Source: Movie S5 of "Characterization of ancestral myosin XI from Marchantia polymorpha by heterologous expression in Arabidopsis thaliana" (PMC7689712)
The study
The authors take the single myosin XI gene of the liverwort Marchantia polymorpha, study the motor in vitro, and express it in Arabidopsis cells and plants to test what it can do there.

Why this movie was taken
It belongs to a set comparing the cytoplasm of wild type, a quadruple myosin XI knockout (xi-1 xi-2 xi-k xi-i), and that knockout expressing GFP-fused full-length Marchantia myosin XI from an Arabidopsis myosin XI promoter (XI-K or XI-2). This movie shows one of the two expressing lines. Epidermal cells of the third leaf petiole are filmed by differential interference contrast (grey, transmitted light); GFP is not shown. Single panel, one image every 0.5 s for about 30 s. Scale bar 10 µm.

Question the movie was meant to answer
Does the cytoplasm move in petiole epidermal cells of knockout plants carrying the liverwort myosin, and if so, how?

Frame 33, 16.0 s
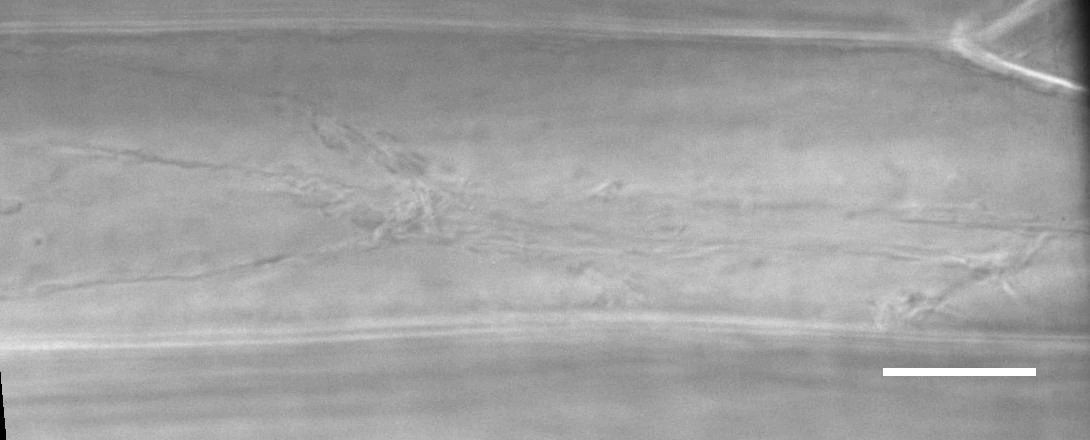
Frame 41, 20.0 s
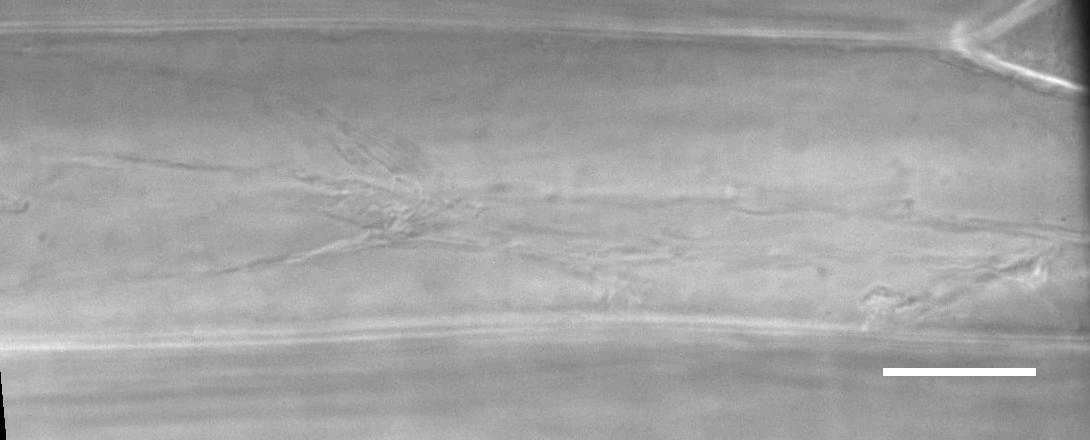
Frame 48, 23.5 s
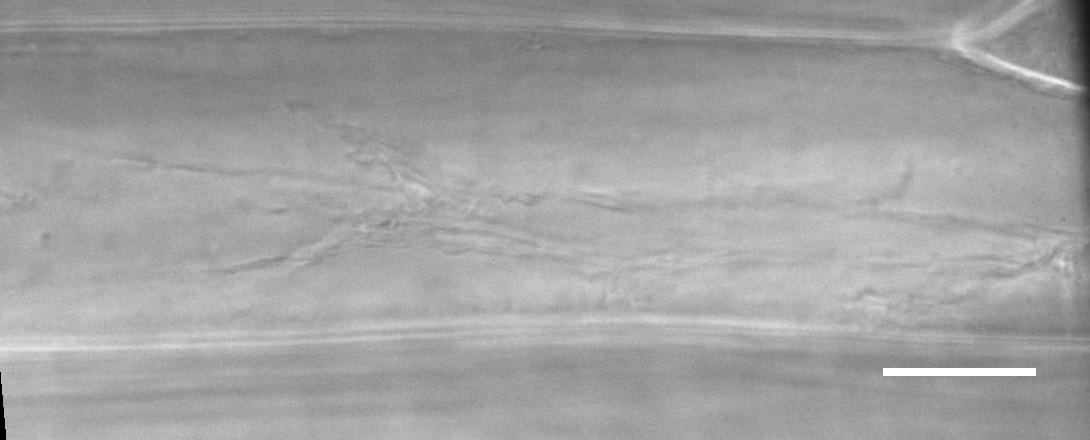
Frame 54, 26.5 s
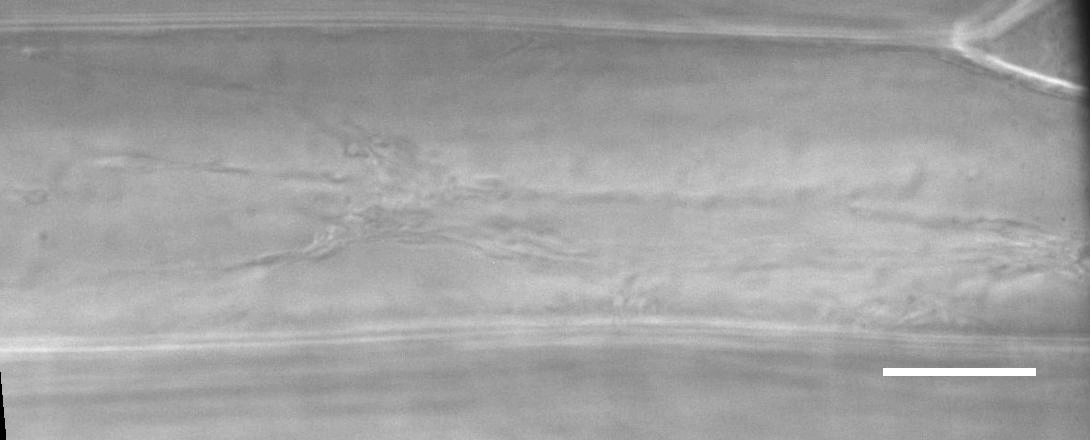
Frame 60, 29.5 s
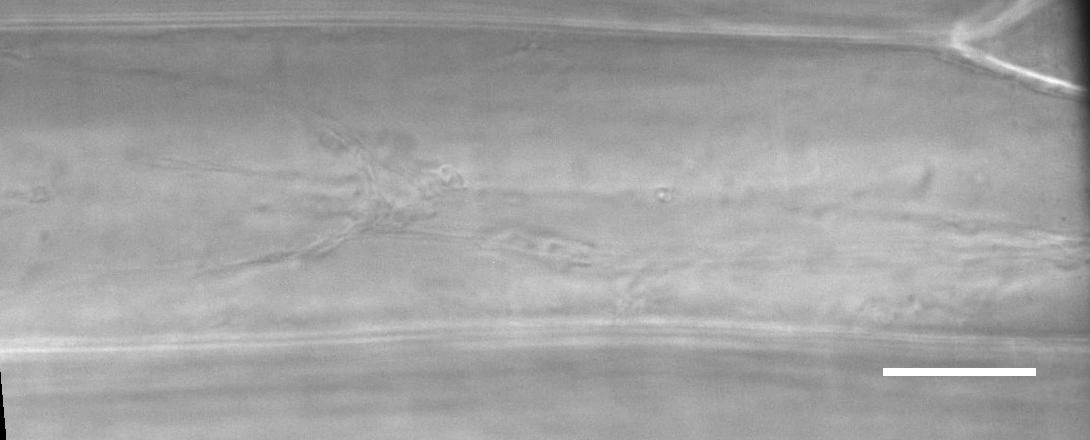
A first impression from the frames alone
A slow bulge seems to hook an off-track body, turn it and draw out a thin link that becomes a forked branch. From 0 to about 19 s the rod-like body keeps one tilt and barely moves. As the bulge on the upper strand passes beside it (about 20-21.5 s), the rod turns upright and a line appears to join it to the bulge. By 22.5 s it tilts the other way. After that a faint V remains: one arm is the strand, the other runs to the rod, and the vertex moves toward mid-cell (my rough estimate is 0.5 µm/s). ER tubules are known to be pulled out by motor-driven cargo in plant cells. This could be such a tether forming, or a new transvacuolar branch being born from a motor-driven bulge. The notes treat off-track bodies as passive flow markers and do not describe this contact.

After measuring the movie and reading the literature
Moving bulge seems to join off-track body, then stalls
In one plant cell driven by a liverwort motor protein, one travelling bulge of cytoplasm appears to join a small rod-shaped body beside its track for about two seconds, then stalls; the rod had begun to change shape before the bulge came, and whether the two were physically linked is untested.

This rests on one contact in one cell. No depth series or membrane marker exists for the movie, so physical linkage, cause and force are untested.

In a petiole epidermal cell of a myosin knockout carrying the liverwort myosin, a bulge of cytoplasm runs along a lengthwise strand and meets a short rod-like body beside it. The first reader saw the bulge hook the rod, turn it, and draw out a thread that became a fork.

The encounter is visible. The bulge arrives at about 1.1 µm/s, travels at 0.64 µm/s beside the rod, leaves the strand sideways and stops by 26 s, while other features pass below. The rod ends up leaning the other way. From 21.5 to 23.5 s a dark L appears to join the two; where measured it is well above an empty area. Stage steps are about one pixel.

The proposed mechanism fits less well. From 8-10 s the rod was already growing an extension toward the strand, and by 18 s its noisy angle read near upright, with the bulge still about 3 µm away. At contact both ends of the rod moved opposite to the bulge. After 24 s the weakest point of the join drops to near background and the path is about as dark as before contact. The fork is the halted bulge and the strand, and it parts by 28 s.

My own reading also has evidence against it. A faint mid-path residue leaves a thread possible. The foot looks held during the join in one of two bands only, and the whole rod, not just the foot, speeds up at 24 s. An earlier bulge also slowed, away from the rod.

In the regions checked, 0 of 3 other DIC movies show the exact event. One, wild type, shows a bulge halting, lifting off and standing upright for about 10 s, so stalling and turning need neither a rod nor the liverwort motor. The knockout's rod-like body is static.

The source paper's Figure 7 and the passages read report only streaming velocity and GFP localisation. The nearest opened work shows links that pull and release plastid tubules (PMC10726010). I put brief merger with an existing projection at about 50%, overlap at different depths at 30%, hooking at 15%.

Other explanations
1. Chance overlap at different depths, a fold or sheet turning in the flow. For: rod changes about 10 s before arrival and reads near upright at 18 s; of two bulges seen passing, the first (0-3 s) did not turn the rod (43° to 33-34°, back to 41° by 3.5 s), though it passed before the extension existed. Against: continuous L and sideways exit of the bulge. About 30%.
2. Motor-driven bulge hooks a body and draws a lasting membrane tubule (first reader). For: timing; a faint residual band after 24 s. Against: foot and top both move opposite to the bulge at contact; two tests show little or no excess over the pre-event path after about 24.5 s. About 15%.
3. New transvacuolar branch. Against: the V parts within about 2 s. About 3%.
4. Drift, focus or splice. Steps of about 1 px against more than 10 px of rod motion and 50 px of bulge motion. About 1-2%, for focus alone.

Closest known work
Nearest opened: PMC10726010 (passages): plastid-ER contacts; a stromule is pulled out and retracts when connectivity with the ER breaks. Same: a transient link to a moving neighbour, then release. Differs: labelled organelles, contact sites shown. Left as new here: only the setting, one unlabelled strand bulge beside a rod in a rescued knockout; no new mechanism is shown.
- PMC4585081 (opened, passages): mitochondria stretched and twisted by surrounding ER, thin regions, snap-back. Differs: labelled, no strand bulge.
- PMC5853478 (opened, passages): optically trapped Golgi remodels ER (41 of 45 control trapping events), connection sometimes broken. Differs: laser force.
- PMC4033215 (opened, passages): ER tubule growth and shrinkage depend on several myosin XIs; network level.
- PMC13680970 (opened, passages): boosted organelles affect others indirectly; population level.
- PMC4411111 (opened, passages): tonoplast bulbs and transvacuolar strands remodel.
- PMC7094074, PMC5216105: seen in search only, not opened.

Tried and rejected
- First crop saturated; replaced by background-flattened crops.
- Moment-based rod angle is unreliable at 15-19.5 s; row centroids and right edges were added, and they do not fully agree.
- Foot "held, then released" as proof of a tether: rejected, since only one of two edge bands is still and the whole rod speeds up at 24 s.
- Line-profile link test: excess at 22.5-24 s, none clear from about 24.5 s. Background subtraction agrees for the weakest point, but leaves a faint mid-path residue.
- Bulge tracker jumped to a strand feature at 28-28.5 s. Early-bulge tracker is noisy; its slowing is read mainly from the kymograph.
- S6 cross-line too weak to count.
- Searches for classic transvacuolar-strand papers gave no direct hit.

